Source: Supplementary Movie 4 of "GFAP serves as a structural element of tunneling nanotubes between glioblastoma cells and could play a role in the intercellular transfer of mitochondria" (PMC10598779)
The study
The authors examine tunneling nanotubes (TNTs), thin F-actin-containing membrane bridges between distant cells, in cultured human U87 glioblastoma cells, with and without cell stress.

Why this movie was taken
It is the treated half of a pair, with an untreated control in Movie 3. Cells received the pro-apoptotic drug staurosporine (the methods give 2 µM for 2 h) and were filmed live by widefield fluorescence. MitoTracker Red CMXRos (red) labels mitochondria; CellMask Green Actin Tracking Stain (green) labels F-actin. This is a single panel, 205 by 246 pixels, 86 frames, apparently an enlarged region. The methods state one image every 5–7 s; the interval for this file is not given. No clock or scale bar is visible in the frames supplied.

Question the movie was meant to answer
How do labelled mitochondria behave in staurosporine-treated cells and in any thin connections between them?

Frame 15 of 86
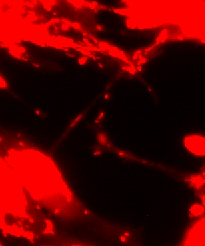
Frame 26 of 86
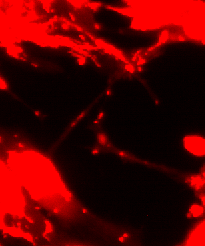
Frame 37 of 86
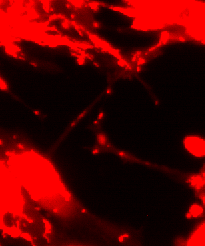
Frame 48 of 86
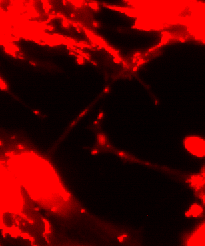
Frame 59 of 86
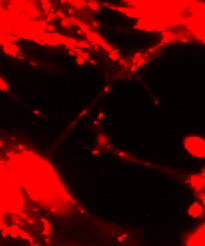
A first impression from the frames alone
One end of the bridge's mitochondrion holds still while the other moves away. Seen: the lower bead stays in place while the upper bead creeps toward the junction. The signal between them dims almost to that of the empty bridge, and the spacing more than doubles without comparable bridge lengthening. The upper bead then stops well short of the junction. Established: mitochondria can be thinned or divided by opposing anchoring and motor forces. Inference: an anchored end in a narrow tube may let a motor pull out a thin tubule or help divide the organelle, so a nanotube could sort mitochondria by size or leave one fragment behind. Two mitochondria lying end to end and separating would look similar.

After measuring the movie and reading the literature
Mitochondrial streak in one nanotube becomes two
In one thin bridge between tumour cells, a single-looking mitochondrial streak came apart into two spots over about five minutes, one end staying put while the other crept away; the paper's own figure already shows this one-to-two change, and one event cannot tell whether one mitochondrion divided or two neighbours parted.

First, what could not be tested. Whether the two parts were ever one mitochondrion needs photoactivation or a membrane marker, and this file has one dye in widefield. There is also no control: Video3, the supposed untreated movie, is the same file pixel for pixel. Neither of the two independent movies repeats the event. In Video1 a bead, already partly resolved, moves from 22.5 to 26-28 px from a fixed neighbour and returns to 19.7 px, and a fit to the nearer bead gave 17.9 falling to 14.4 px. Video2 shows nothing convincing by eye.

What is seen is solid, once. In this bridge an elongated mitochondrial streak becomes two spots. The lower bead stays within about a pixel while the upper segment creeps about 7 px at frames 16-51, slows, and stops 31-33 px short of the junction bead. Spacing rises from 8.0 to 13.9 px by frame 57 and 14.7 at the end, a factor of 1.7-1.8 rather than more than two. Drift, saturation and repeated frames do not explain it. The opening is local: one gap grows from about 6 to 11-12 px, while two peaks within the upper segment stay about 4 px apart. Signal in the gap above bridge and blur falls from about 50 to 7 grey levels.

Several measurements count against a simple pulling story. The lower bridge lengthens 22-27% and faint marks on it diverge in the same window. Total signal falls 35%, mainly from the lower piece, and several peaks exist from the start. The fit is unstable during the opening, and a faint thread may remain.

I give about 45% to one mitochondrion or joined chain separating at one site, 35% to end-to-end neighbours parting, 12% to mainly bridge stretch, 8% to a surviving thin link. Anchoring, motors and fission machinery are untested; neither piece is seen to enter a cell, so sorting is speculation.

The paper already pictures the outcome: Fig. 4D marks one spot at 0 min and two at 10 min, described as trafficking. Text read and the other figures and supplements opened do not discuss it. Fission of a mitochondrion inside a nanotube has been reported in mesothelial cells, with pieces moving both ways (PMC11035862), and force-driven fission in cell bodies (PMC10998583). What remains new is one stationary, dimming piece, seen in one event.

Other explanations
1) Two or more mitochondria end to end that parted: about 35%. For: multiple peaks from frame 1; in Video1 a separate bead moves off a fixed neighbour and comes back. Against: about 50 grey levels of unexplained signal between the peaks at the start, which small unresolved pieces could also give.
2) Passive bridge stretch as the cell edge withdraws: about 12% as main cause, probably contributes. For: lower bridge +22-27%, faint marks diverge. Against: gap x1.7-1.9 with unchanged spacing in the upper segment, though a mitochondrion may simply be stiffer than the tube.
3) Still one mitochondrion, joined by a thin matrix-poor tubule: about 8%. For: residual excess of about 7. Not separable in one-colour widefield.
4) Fading or defocus of the middle: rejected as sole cause, since the upper segment moves about 7 px relative to the lower bead.
5) Drift, saturation, duplicate frames: rejected.

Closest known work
PMC11035862 (opened in part), nearest: in live mesothelial H28 nanotubes a mitochondrion undergoes fission inside the TNT and the pieces move in both directions (its Fig. 4B, Video 3). Same: one-to-two separation in a TNT. Differs: cell type, no staurosporine, both pieces move.
PMC10998583 (opened in part): tensile force pulls tubules and drives fission (DRP1/MFF, ER) in cell bodies; mechanism demonstrated there, untested here.
PMC7478960 (opened in part): KIF5B-driven mitochondrial tubulation; not TNTs.
PMC13578765 (opened in part): mitochondria in glioblastoma-astrocyte TNTs, median maximum speed 16 nm/s; no splitting in passages found.
PMC5833423 (abstract only): 17.5 nm/s in membrane nanotubes.
Left as new: only that one piece stays still and dims, seen once, cause unknown.

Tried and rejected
Drift, saturation, duplicate frames as causes. Uniform stretch as sole cause. Video3 as control: identical file. Video1 as a repeat: my first eye reading of the kymograph suggested it, but tracking shows the bead returns and the nearer-bead fit shows no widening. Transfer of content from lower to upper piece: upper signal does not rise overall. Three-peak values during opening: unstable, not used. Speeds in micrometres: scale bars conflict.

